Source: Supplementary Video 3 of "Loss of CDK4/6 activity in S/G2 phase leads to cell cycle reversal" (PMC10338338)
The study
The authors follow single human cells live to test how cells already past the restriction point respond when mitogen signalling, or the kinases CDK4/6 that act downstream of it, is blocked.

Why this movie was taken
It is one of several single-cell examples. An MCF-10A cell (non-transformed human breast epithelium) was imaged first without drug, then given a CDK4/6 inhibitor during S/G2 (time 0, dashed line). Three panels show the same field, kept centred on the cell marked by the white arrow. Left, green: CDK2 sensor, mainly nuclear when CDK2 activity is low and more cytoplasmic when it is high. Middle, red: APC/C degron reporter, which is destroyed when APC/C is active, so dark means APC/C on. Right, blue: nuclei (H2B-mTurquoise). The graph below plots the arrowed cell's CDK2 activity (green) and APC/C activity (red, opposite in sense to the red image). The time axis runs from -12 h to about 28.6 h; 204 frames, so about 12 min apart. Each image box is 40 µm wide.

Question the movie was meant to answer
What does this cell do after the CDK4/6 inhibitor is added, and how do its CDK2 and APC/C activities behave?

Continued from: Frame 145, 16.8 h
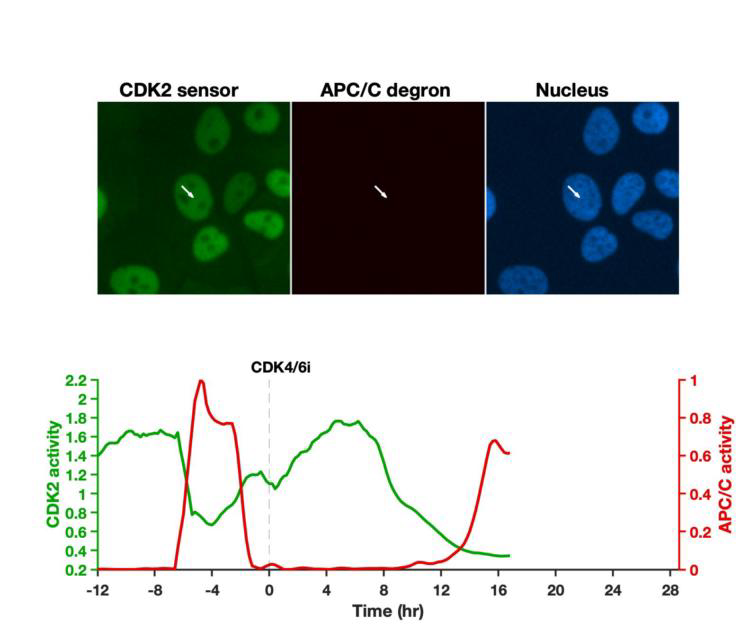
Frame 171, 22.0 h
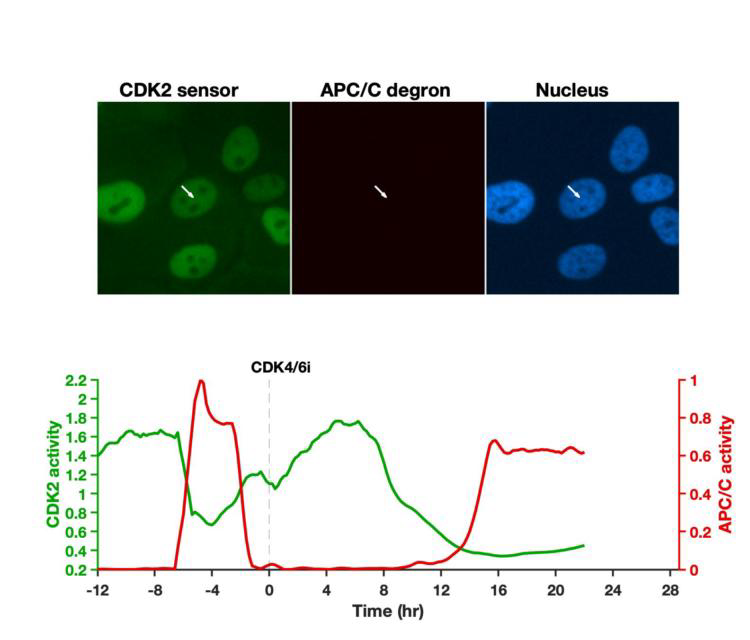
The treated daughter holds its cycle exit as a stable state, with APC/C on and CDK2 low in a single, uncondensed nucleus. APC/C activity settles near 0.62 after its earlier peak and stays there for about five hours, while the nucleus remains free of degron reporter. APC/C-Cdh1 is probably destroying any new cyclin A, and blocked CDK4/6 should keep Rb restraining E2F, so the two reinforce each other.

CDK2 activity creeps from about 0.34 to 0.45, slowly but steadily. This could be a little cyclin E-CDK2, which APC/C does not target, or incomplete CDK4/6 inhibition; sensor drift is also possible. It stays below the early-G1 minimum of 0.67, with the sensor still mainly nuclear, so it is not yet re-entry.

Neighbours share this state: all keep sensor in the nucleus, lack degron reporter, and none is seen in mitosis. That fits the drug holding post-mitotic daughters in G0/G1, although some neighbours may have exited without dividing, like this cell.

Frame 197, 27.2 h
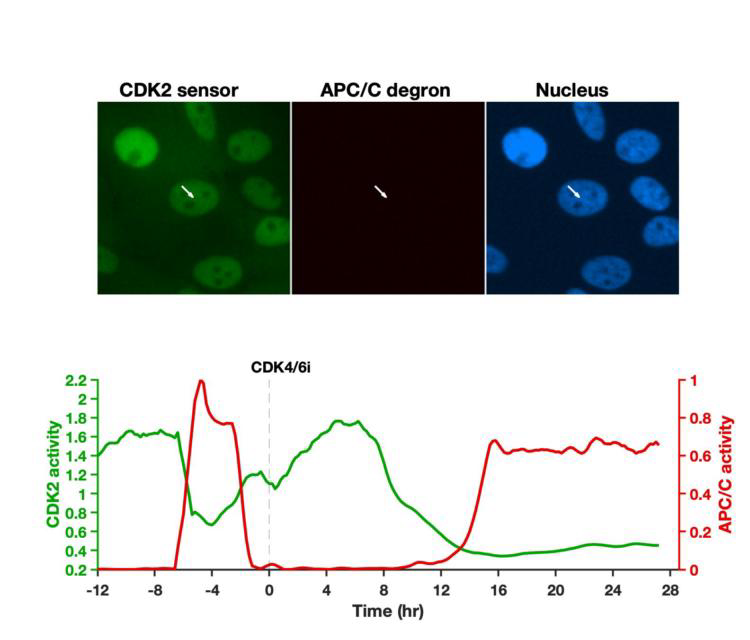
The treated daughter remains out of the cycle, and the slow CDK2 creep I left open at 22.0 h has stalled rather than become re-entry. CDK2 activity levels off near 0.45 to 0.47, with the sensor still mainly nuclear, while APC/C activity wanders between about 0.61 and 0.69 and no degron reporter returns. The nucleus stays single and uncondensed, about 12 h after APC/C came back on. APC/C-Cdh1 and hypophosphorylated Rb are probably still holding cyclin A down. With the inhibitor presumably still present, this shows a stable state but not whether it is reversible.

All visible neighbours also lack reporter and keep sensor in the nucleus. One with an unusually large nucleus migrates past the arrowed cell and compacts abruptly near 24.2 h: its nucleus loses about a fifth of its area and brightens in H2B with little change in total, so the same chromatin fills less space. A nucleolus-like gap can still be seen and the sensor stays nuclear, so its envelope is probably intact and it is in interphase, more likely rounding up than entering mitosis, although early stress cannot be excluded.

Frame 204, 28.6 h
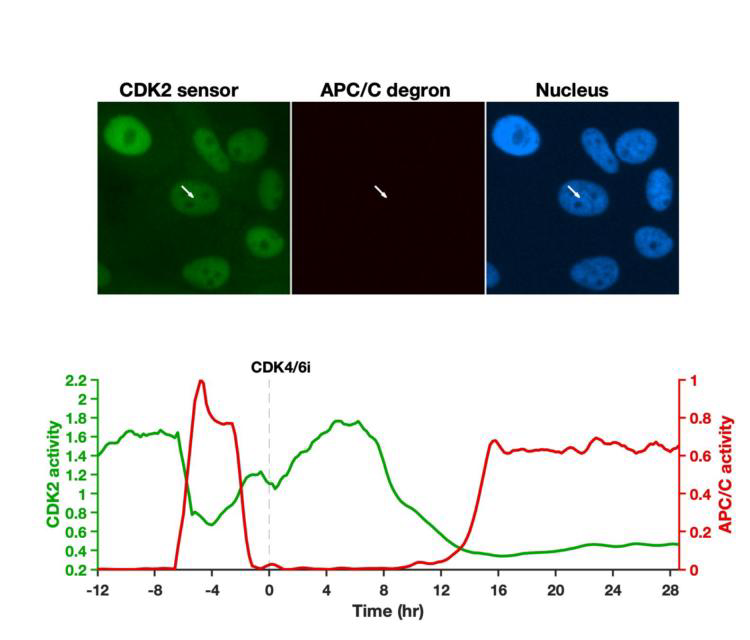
The treated daughter ends the movie still out of the cycle, and the steady state is unchanged: CDK2 stays near 0.46, APC/C activity fluctuates between about 0.62 and 0.67, no degron reporter returns, and the nucleus remains single and uncondensed. In this cell, high CDK2 with APC/C off did not amount to irreversible commitment. Without CDK4/6 activity it still climbed to its mother's CDK2 level, then lost it over several hours, and APC/C came back on only afterwards, without mitosis. Loss of Rb phosphorylation, E2F output and cyclin A remains the probable cause, and neighbours that divided probably reached mitosis before that decay. Neither DNA content nor reversibility is tested here.

The large, H2B-bright neighbour stays compact, recovering little of the area it lost. Its nucleolus-like gap, nuclear sensor and lack of reporter persist, so it remains in interphase and has not fragmented over more than four hours. That makes imminent death less likely, though why it compacted stays unexplained.

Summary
Mitogens act through cyclin D-CDK4/6 to phosphorylate Rb and release E2F. E2F induces cyclins E and A, whose partner CDK2 helps keep Rb phosphorylated, while APC/C inactivation lets cyclin A accumulate. Before treatment, the mother held CDK2 near 1.6 with APC/C off and divided by -5.2 h. Her daughter passed through a short G1, shutting APC/C off by -1.2 h, and was probably in early S phase when the CDK4/6 inhibitor arrived. After a brief dip that vehicle also produces, CDK2 rose to about 1.77 by 4.8 h, then fell from about 6.2 h to 0.63 at 11.6 h and 0.34 near 16 h. Degron reporter kept rising until about 9.8 h, then declined. APC/C switched back on between about 12 and 16 h, and the reporter was gone by 15.0 h, all within an uncondensed nucleus that grew larger than the mother's. CDK2 then stayed below 0.5 and APC/C near 0.65 until 28.6 h. Falling Rb phosphorylation, E2F output and cyclin A probably caused this exit, but none was measured. Several neighbours divided, the last entering mitosis by 12.0 h.

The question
After CDK4/6 inhibition, the arrowed cell does not divide; it leaves S/G2 for a G0-like state. CDK2 first rises, then collapses while APC/C is still essentially off. APC/C reactivates only afterwards, and the state lasts to the end. The movie answers this clearly for this cell: 4.2 h shows the nucleus excluding CDK2 sensor and holding degron reporter, 11.6 h shows sensor back in the nucleus while reporter persists, and 28.6 h shows nuclear sensor with no reporter. The full trace gives the order.

Causation is answered partly. In the study's companion movies, a vehicle-treated cell holds CDK2 near 1.7 and enters mitosis at 5.8 h, about 12 h after shutting off APC/C. A CDK4/6-inhibited cell that shut APC/C off at about -4.8 h, earlier than this one, still enters mitosis at about 6.0 h, 11 h later. On that schedule the arrowed cell was due near 10 h, when its CDK2 was already 0.84. This fits a race between mitosis and CDK2 loss, but each comparison is one cell, and neither Rb phosphorylation nor DNA content is measured.

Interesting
1. CDK2 rises for over four hours after treatment, and its collapse takes hours more. Existing cyclin A or E2F transcripts may act as a timed reserve. The delay is clear, its cause is not; CDK4/6 inhibitors have also been reported to redistribute p21 onto CDK2 (PMC9546874). Tracking endogenous cyclin A, E2F transcription and Rb phosphorylation, with and without p21, would separate reserve decay from CDK2 inhibition.

2. Around 10 to 13 h, CDK2 is low while APC/C is still mostly off, a combination not seen in the daughter's G1. Persistent Emi1 may block APC/C-Cdh1. The delay is clear in this cell, but reporter already declines slowly from 10 h, and in the study's MCF7 example APC/C returns while CDK2 is still near 1, so the lag is not fixed. I am unsure of Emi1. Imaging tagged Emi1, or depleting it at this stage, would test this.

3. One neighbour's metaphase plate became a single lobed chromatin mass at 2.2 to 2.6 h. This may be failed segregation yielding a tetraploid cell, or closely apposed sisters. I am moderately sure of abnormal exit and unsure of drug involvement. Three-dimensional imaging with a membrane marker, DNA measurement and untreated controls would help.

